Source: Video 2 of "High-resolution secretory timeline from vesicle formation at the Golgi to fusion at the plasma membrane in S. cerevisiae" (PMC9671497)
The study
The authors use fast spinning-disk confocal microscopy of living budding yeast to follow secretory vesicles and the proteins associated with them, each tagged in the genome and expressed from its own promoter.

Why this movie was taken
It is part of the basic description of vesicle behaviour in the bud. The cells are diploids with one GFP-tagged and one untagged copy of Sec4, the Rab protein on secretory vesicles; there is no drug treatment. Single panel, one channel, shown in inverted grey, so darker means more GFP-Sec4. Each frame is a sum projection; the paper's usual setting for this strain is six planes covering about 1.5 µm near the coverslip, about 0.176 s per stack, which fits the printed clock (0.024 to 26.249 s). Playback is 2x real speed. Scale bar 2 µm. A green arrowhead, later numbered 1, was added by the authors; the caption does not explain it.

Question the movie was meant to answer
How does an individual Sec4-marked vesicle behave at the plasma membrane of the bud, and over what time?

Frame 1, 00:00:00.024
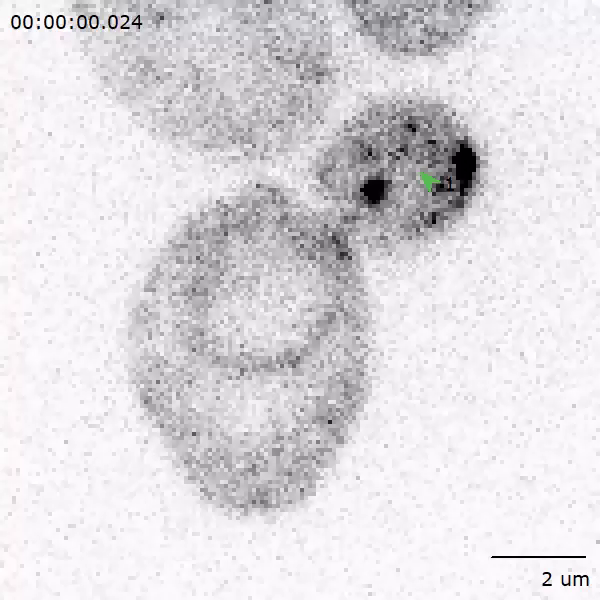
Budding yeast grows by sending secretory vesicles into its bud, and this diploid cell is doing that with a medium-sized bud, about 3 µm long. From other work, vesicles form at the late Golgi, where the exchange factor Sec2 loads Sec4 with GTP. The myosin Myo2 then carries them along actin cables, and Sec4 helps engage the exocyst, which tethers them to the plasma membrane before SNAREs drive fusion. Sec4 is later released from the membrane by GDI and reused. Loss of a spot could therefore mean fusion, but also Sec4 release or departure from the imaged slab.

The system is already strongly polarized. GFP-Sec4 is concentrated in the bud, with a dense cap at the tip, where many vesicles are probably crowded too closely to resolve. Smaller puncta elsewhere are candidate single vesicles. The large spot nearer the neck is too intense for one ordinary vesicle; it may be a vesicle cluster or a late Golgi element. The mother holds mostly diffuse Sec4, probably the cytosolic pool, around paler organelles, likely vacuole or nucleus.

The arrowhead marks a bud site away from the crowded tip, with no distinct punctum there yet. The test is whether a vesicle arrives, how long it stays, and how its signal ends.

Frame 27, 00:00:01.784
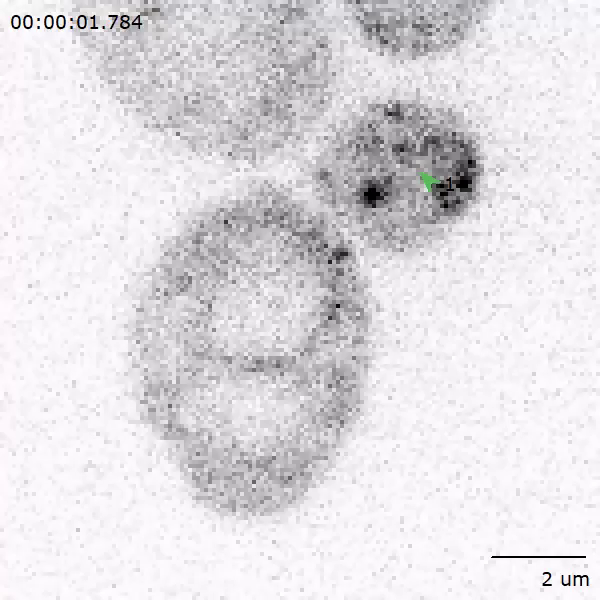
The bud's vesicle pool is being reshuffled within two seconds, while polarity toward the tip holds. The dense Sec4 cap persists through most of the interval, then looks thinner and broken by 1.784 s, with the remaining signal concentrated on one flank of the tip. The crowded vesicles have probably spread along the cortex or moved in depth. Fusion of some could contribute, but one loss of intensity cannot separate these.

Smaller puncta change position from stack to stack, as expected of vesicles not yet firmly tethered. The large spot near the neck barely moves, which favours a Golgi element or an anchored cluster over a freely moving vesicle.

In the mother, Sec4 forms a short streak beside the neck, then separate puncta along the adjoining cortex. These may be vesicles on actin cables heading for the bud, though none is seen crossing.

A punctum shows up close to the marked site at 1.432 s and is fainter at 1.784 s, so a stable arrival there is not yet established.

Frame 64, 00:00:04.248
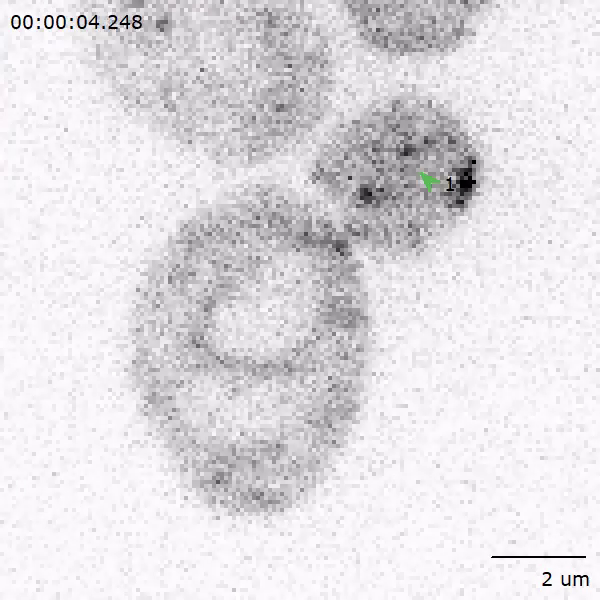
The bud keeps its Sec4 pool focused at the growing tip while the large body near the neck loses at least a third of its signal. The tip signal flickers and shifts along the cortex, then gathers into a compact patch by 4.248 s. This favours rearrangement of crowded vesicles over bulk loss by fusion, though new arrivals may also contribute.

The body near the neck stays compact and intense through 3.368 s, then is weaker and patchier by 3.896 s. The remnant keeps exactly the same place, so part of the structure is still anchored. A vesicle cluster losing members, by departure or by fusion, fits best; a body moving partly out of the imaged depth is also possible. Fusion is not shown.

Two puncta stand out at 3.368 s on the side of the bud near the marked site. From 3.9 s a single one is followed through 4.248 s, about 0.6 µm beyond the arrowhead's point. It is a candidate for a vesicle coming in to the membrane, though its link to either earlier spot is uncertain. In the mother, Sec4 forms a compact spot beside the neck from about 3.5 s, perhaps cargo queuing for entry.

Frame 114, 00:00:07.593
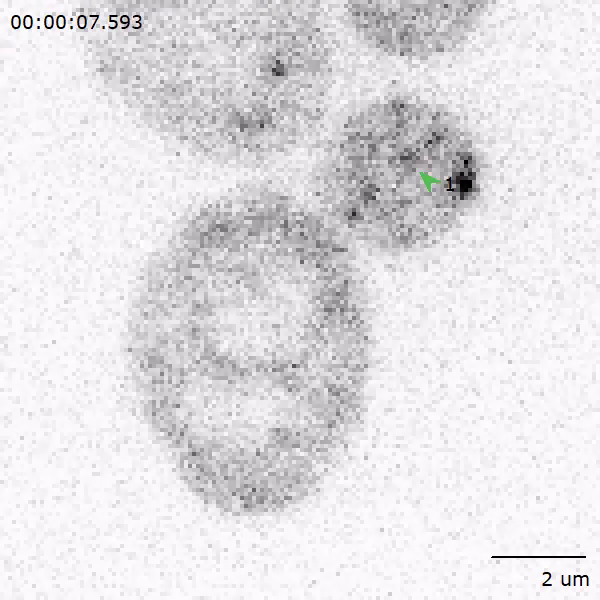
A probable secretory vesicle arrives at the bud surface and stops. The punctum already near the marked site slides about 0.25 µm between 4.25 and 4.95 s, then holds its place to within a few hundredths of a µm. At 7.593 s it is dimmer but still there, so its Sec4 flickers without being lost. The stillness fits exocyst tethering, on a stretch of membrane that in this projection could face the coverslip. It has been held for about 2.6 s so far. Earlier budding-yeast work put tethering near 18 s [PMC4833314], so no end is expected yet on that figure.

The body near the neck is now a single compact punctum about as strong as this vesicle, in the body's original place. That supports a cluster reduced to one or a few vesicles rather than a Golgi element drifting away. The tip patch persists, so polarized delivery continues.

Cargo may also be entering the bud. The compact spot beside the neck in the mother lasts to 4.95 s, weaker spots lie at the boundary from 5.1 to 6.5 s, and a compact spot sits just inside the bud at 6.7-7.1 s, about 0.5 µm along. The weak middle steps make this crossing uncertain.

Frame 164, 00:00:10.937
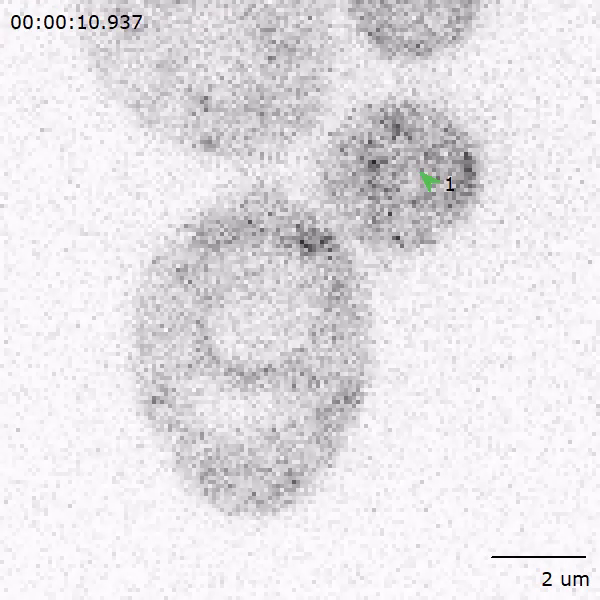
The marked vesicle completes its stay at the bud surface: Sec4 is held in one place until about 10.2 s and then lost in roughly half a second. Allowing for bleaching, its signal does not decline during the hold. It is still clear at 10.233 s, weak at 10.409 s and at background by 10.761 s. Counting from its arrival gives a dwell of about 5.5 s, shorter than the 18 s from earlier budding-yeast work [PMC4833314]. A neighbouring spot toward the neck, about 0.9 µm away, was already present at 10.233 s, so it need not be this vesicle leaving. Abrupt loss without departure is what fusion followed by Sec4 dispersal would produce. The rest of the bud keeps its overall Sec4 level through the loss, which makes a general change of depth less likely, but this one vesicle could have moved in depth.

The punctum left from the body near the neck also disappears, between 9.0 and 9.7 s, after holding its place until then. A weak spot about 0.5 µm away at 9.177 s leaves movement possible.

The tip cluster shrinks over the same seconds, from a dense patch at 9.177 s to a thin cortical crescent by 10.937 s. Fusion or spreading probably contributes. Meanwhile Sec4 gathers in the mother beside the neck, probably new cargo approaching the bud, though no crossing is visible.

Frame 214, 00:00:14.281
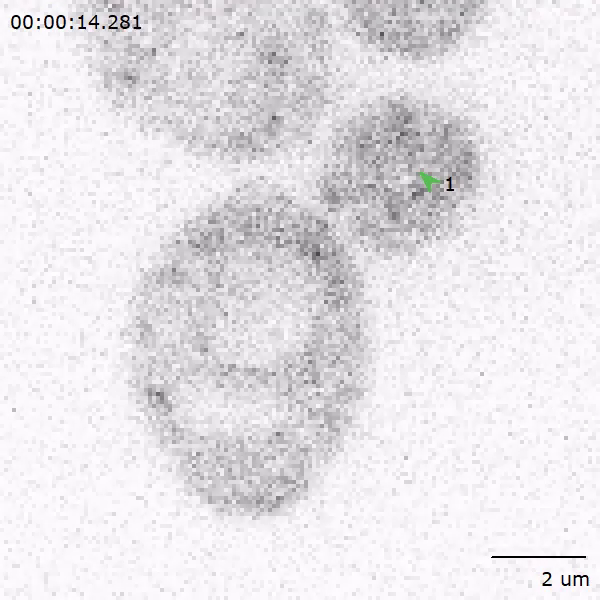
The bud now loses its sharp concentration of Sec4 at the tip, although the bud as a whole stays richer in Sec4 than the mother. The thin crescent gathers into a compact patch around 12.2 s and is almost gone by 12.7 s. Bleaching over these seconds is small and the bud's interior level holds, so the cap really empties. Fusion followed by Sec4 release could do this, but dispersal along the cortex or movement in depth could too.

A second probable vesicle appears on the neck-facing, lower flank of the arrowhead, about 0.7 µm from where the first was held. Its signal is faint from about 13.4 s and distinct from 13.9 s through 14.281 s in one place. A spot within about 0.2 µm of the same place at 11.465 s lasted only one stack and cannot be linked to it. The first vesicle's own site stays empty, which strengthens the case that its tethered stay has ended.

In the mother, the Sec4 accumulation beside the neck stays high from about 10.9 to 12.3 s and then spreads out. A patch appears at the base of the bud at 14.1-14.3 s, possibly newly delivered vesicles, but no crossing is visible.

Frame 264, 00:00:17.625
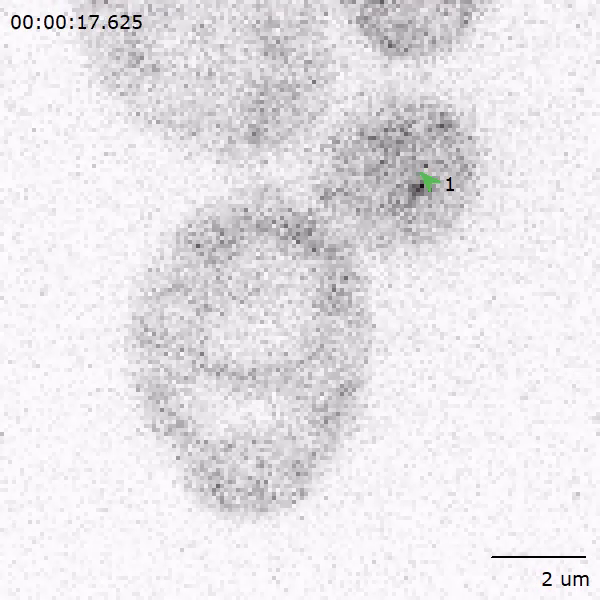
The second probable vesicle stays in place near the marked site, about 0.7 µm from where the first was held. Its Sec4 recurs at the same spot from the start of this interval to 17.625 s, dimming for single stacks near 15.3 and 16.7 s, as the first vesicle's did, and is compact and intense at the end. Counted from about 13.9 s, it has been held for some 3.7 s, which fits exocyst tethering on the membrane facing the coverslip. The arrowhead hides part of it, so the dips may be partly measurement noise. The gap of about 3 s after the first vesicle's loss, and the different place, favour a new vesicle over a return of the first.

By contrast, an intense spot low on the bud's flank at 14.809 s is no longer distinct at 15.337 s, too brief to call a tethered stay.

Sec4 gathers beside the neck in the mother around 14.5-15.5 s, then spreads. Weak spots lie between it and the bud at 16.0-16.4 s, and from about 16.7 s a punctum stays at the bud base. This order suggests cargo entering the bud, but the object cannot be followed continuously across the neck. The tip cap does not re-form; only a small distal patch appears at 17.625 s.

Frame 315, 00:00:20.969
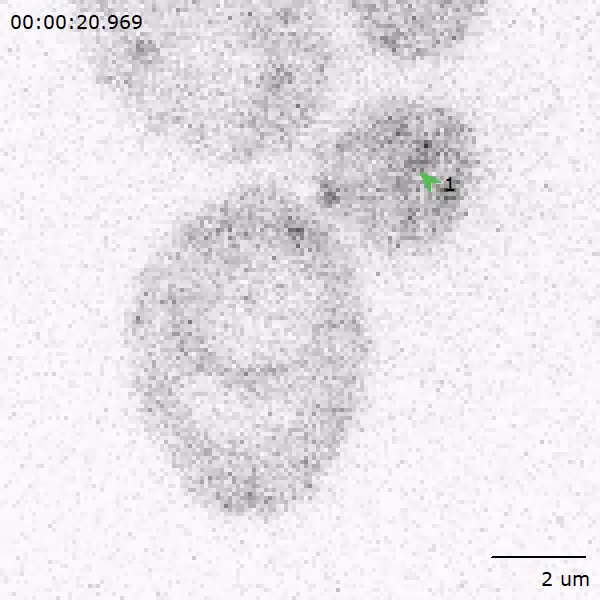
The second vesicle ends its stay much as the first did: Sec4 is still compact at 17.977 s, flickers, is last clear near 18.33-18.5 s and is at background by 18.68 s. Its held time is therefore about 4.5-5 s, close to the first vesicle's 5.5 s, and again no spot is seen leaving. Fusion followed by Sec4 release fits both endings, though release without fusion or movement of this vesicle in depth remains possible.

Another Sec4 spot on the tip-facing side of the marked site behaves differently. It is seen at 19.209 s, shifts from stack to stack, is intense at 20.441 s, and by 20.969 s the clearest spot lies roughly 0.5 µm away. It looks like a mobile vesicle, or two, rather than a held one.

At the bud base, a Sec4 punctum stays in one place throughout, to within a few hundredths of a µm, for about 4 s so far. Its strength is close to that of the first vesicle, so it may be one vesicle or a small cluster paused near the neck rather than a Golgi element. The mother's pool beside the neck peaks near 19.2 s, then shrinks, without visible crossing. The bud stays enriched, but no sharp tip cap returns.

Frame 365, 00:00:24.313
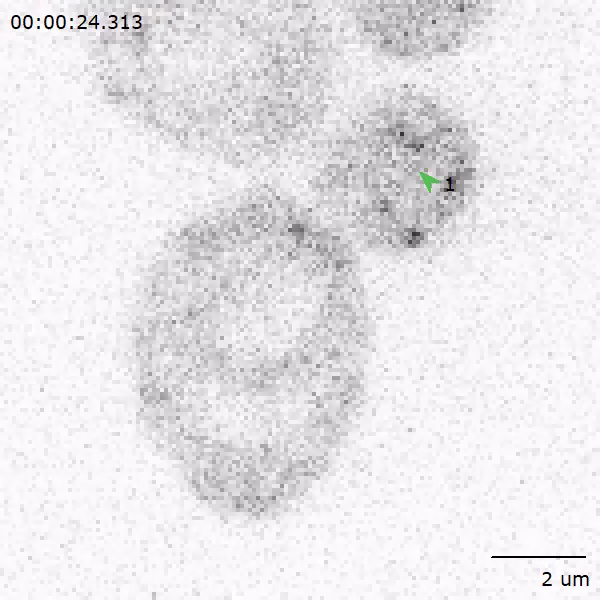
The punctum paused at the bud base sets off and is delivered to the flank of the bud. It holds its place to 21.673 s, then appears farther along one line in each successive stack and reaches the flank cortex by 22.201 s, about 1.6 µm away. That is an average near 3 µm/s, with steps of roughly 2-4 µm/s. Actin cables extend toward the mother at only about 0.3-0.7 µm/s [PMC7900418], so this fits Myo2 transport along a cable. The spot then stays within about 0.1 µm through 24.313 s, probably tethered. It looks stronger there than at the base, so it may have joined another vesicle: a weaker spot was near the stopping place at 21.497 s, though not at 21.673 s. Its five-second pause ended in departure, a warning that stillness alone does not mean tethering before fusion.

The spot on the tip-facing side of the marked site first moves about 0.4 µm, then keeps one place from about 22.2-22.5 s, so a vesicle there may now be tethered too.

Sec4 also gathers again at the distal tip from about 23.1 to 24.1 s, so delivery to the tip resumes in part. The marked site shows no lasting punctum. The mother's Sec4 pool gathers beside the neck near 22.5-23 s, consistent with continued supply.

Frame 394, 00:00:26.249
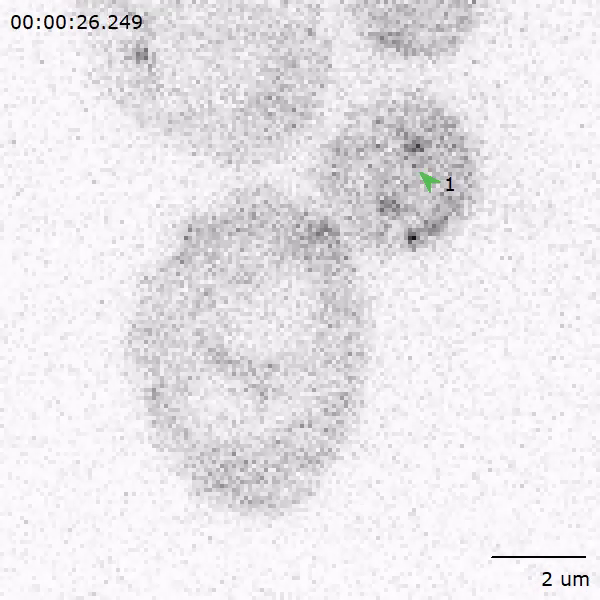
The bud ends the movie with three Sec4 bodies held nearly in place, so several vesicles or small clusters may be tethered at once. The spot on the tip-facing side of the marked site has now kept its position for about 3.7-4 s. The flank spot, delivered earlier by fast transport, dims around 25 s but is compact again at 26.249 s, after about 4 s at the cortex. A third, between the marked site and the bud base, brightens at 24.665 s and stays, though broader. All outlast the recording, so their dwell times are minimums and no fusion is shown.

A Sec4 crescent lines the cortex beside the flank spot at 26.249 s, perhaps vesicles gathering there, but it is seen in the last stack only, too briefly to call a new cap. The patch at the distal tip has meanwhile faded.

In the mother, the Sec4 accumulation shifts about 0.5 µm toward the neck, then broadens. At roughly 0.3-0.4 µm/s, this suggests a slow cluster or late Golgi element rather than rapid vesicle transport; no crossing is visible.

The complete records remain the first vesicle, held about 5.5 s, and the second, about 4.5-5 s; both then lost Sec4 quickly without a visible departure.

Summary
A budding yeast cell enlarges its bud by delivering secretory vesicles to the bud's plasma membrane. From other work, Sec4 on the vesicles helps recruit the machinery for transport and exocyst tethering, and it leaves the membrane around or after fusion. Here GFP-Sec4 was concentrated in the bud throughout, beginning as a dense tip cap with a large body nearer the neck (0.024 s). That body dropped sharply from about 3.4 s to a single punctum, which held its place until about 9 s. One probable vesicle slid in to the marked site by 4.95 s, stayed until about 10.2 s and lost its signal by 10.76 s. The tip cap thinned and emptied by about 12.7 s. A second probable vesicle, about 0.7 µm away, was held from about 13.9 to 18.4 s and also vanished. A punctum paused at the bud base from about 16.7 s set off at 21.7 s and reached the flank within half a second, at about 3 µm/s. The tip regathered Sec4 briefly at 23.1-24.1 s. At 26.249 s three Sec4 bodies remained nearly in place. Bleaching removes about 40% of the signal over the movie, but not in these sudden steps.

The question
Largely answered for two vesicles. A vesicle reaches the bud membrane, holds nearly still for about 5 s, and then loses its Sec4 within about half a second, without visible departure. The first was followed from its short final approach (about 0.25 µm, 4.25-4.95 s) through a hold of about 5.5 s, varying by only a few hundredths of a µm and without gradual fading. The second was held about 4.5-5 s, though the arrowhead hides part of it and its arrival was not seen. The caption of the companion Video 1 counts rapid GFP-Sec4 loss from a stationary punctum as a fusion event, and both endings meet that definition. Earlier budding-yeast work reported about 18 s of tethering [PMC4833314], longer than either stay here. Sec4 alone cannot exclude release without fusion or movement of one vesicle in depth, and stillness alone is not enough: the punctum at the bud base also held still for about 5 s, then travelled away. Two stays cannot give a typical time.

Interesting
1. The tip cap emptied by about 12.7 s, regathered weakly at 23.1-24.1 s, and a crescent appeared on the flank in the last stack. The delivery site may wander as the bud grows. Confidence is moderate that the cap really emptied, since bleaching is too slow to explain it; depth changes could still contribute. Imaging the whole bud with Sec4 and a polarity marker such as active Cdc42 would test this.

2. The large body near the neck fell from about 3.4 s to roughly the strength of one vesicle, kept the same place, and vanished between 9.0 and 9.7 s. It could be a group of vesicles at one site leaving or fusing in turn, or a late Golgi element releasing Sec4 vesicles. The dimming and fixed place are clear; the identity is uncertain. Two-colour imaging with Sec7, a late Golgi marker, and with an exocyst subunit would distinguish them.

3. Cargo seems to pause on both sides of the neck. Sec4 repeatedly gathered in the mother beside the neck, notably near 11-12, 15, 19 and 23 s, and a punctum waited at the bud base for about 5 s before its rapid run to the flank. Two possible slow crossings, near 5-7 and 16-17 s, could not be followed without gaps. Confidence is high for the run, moderate for the pauses, low for the crossings. Faster imaging with Sec7, Myo2 and labelled actin cables would show what holds cargo there and what releases it.

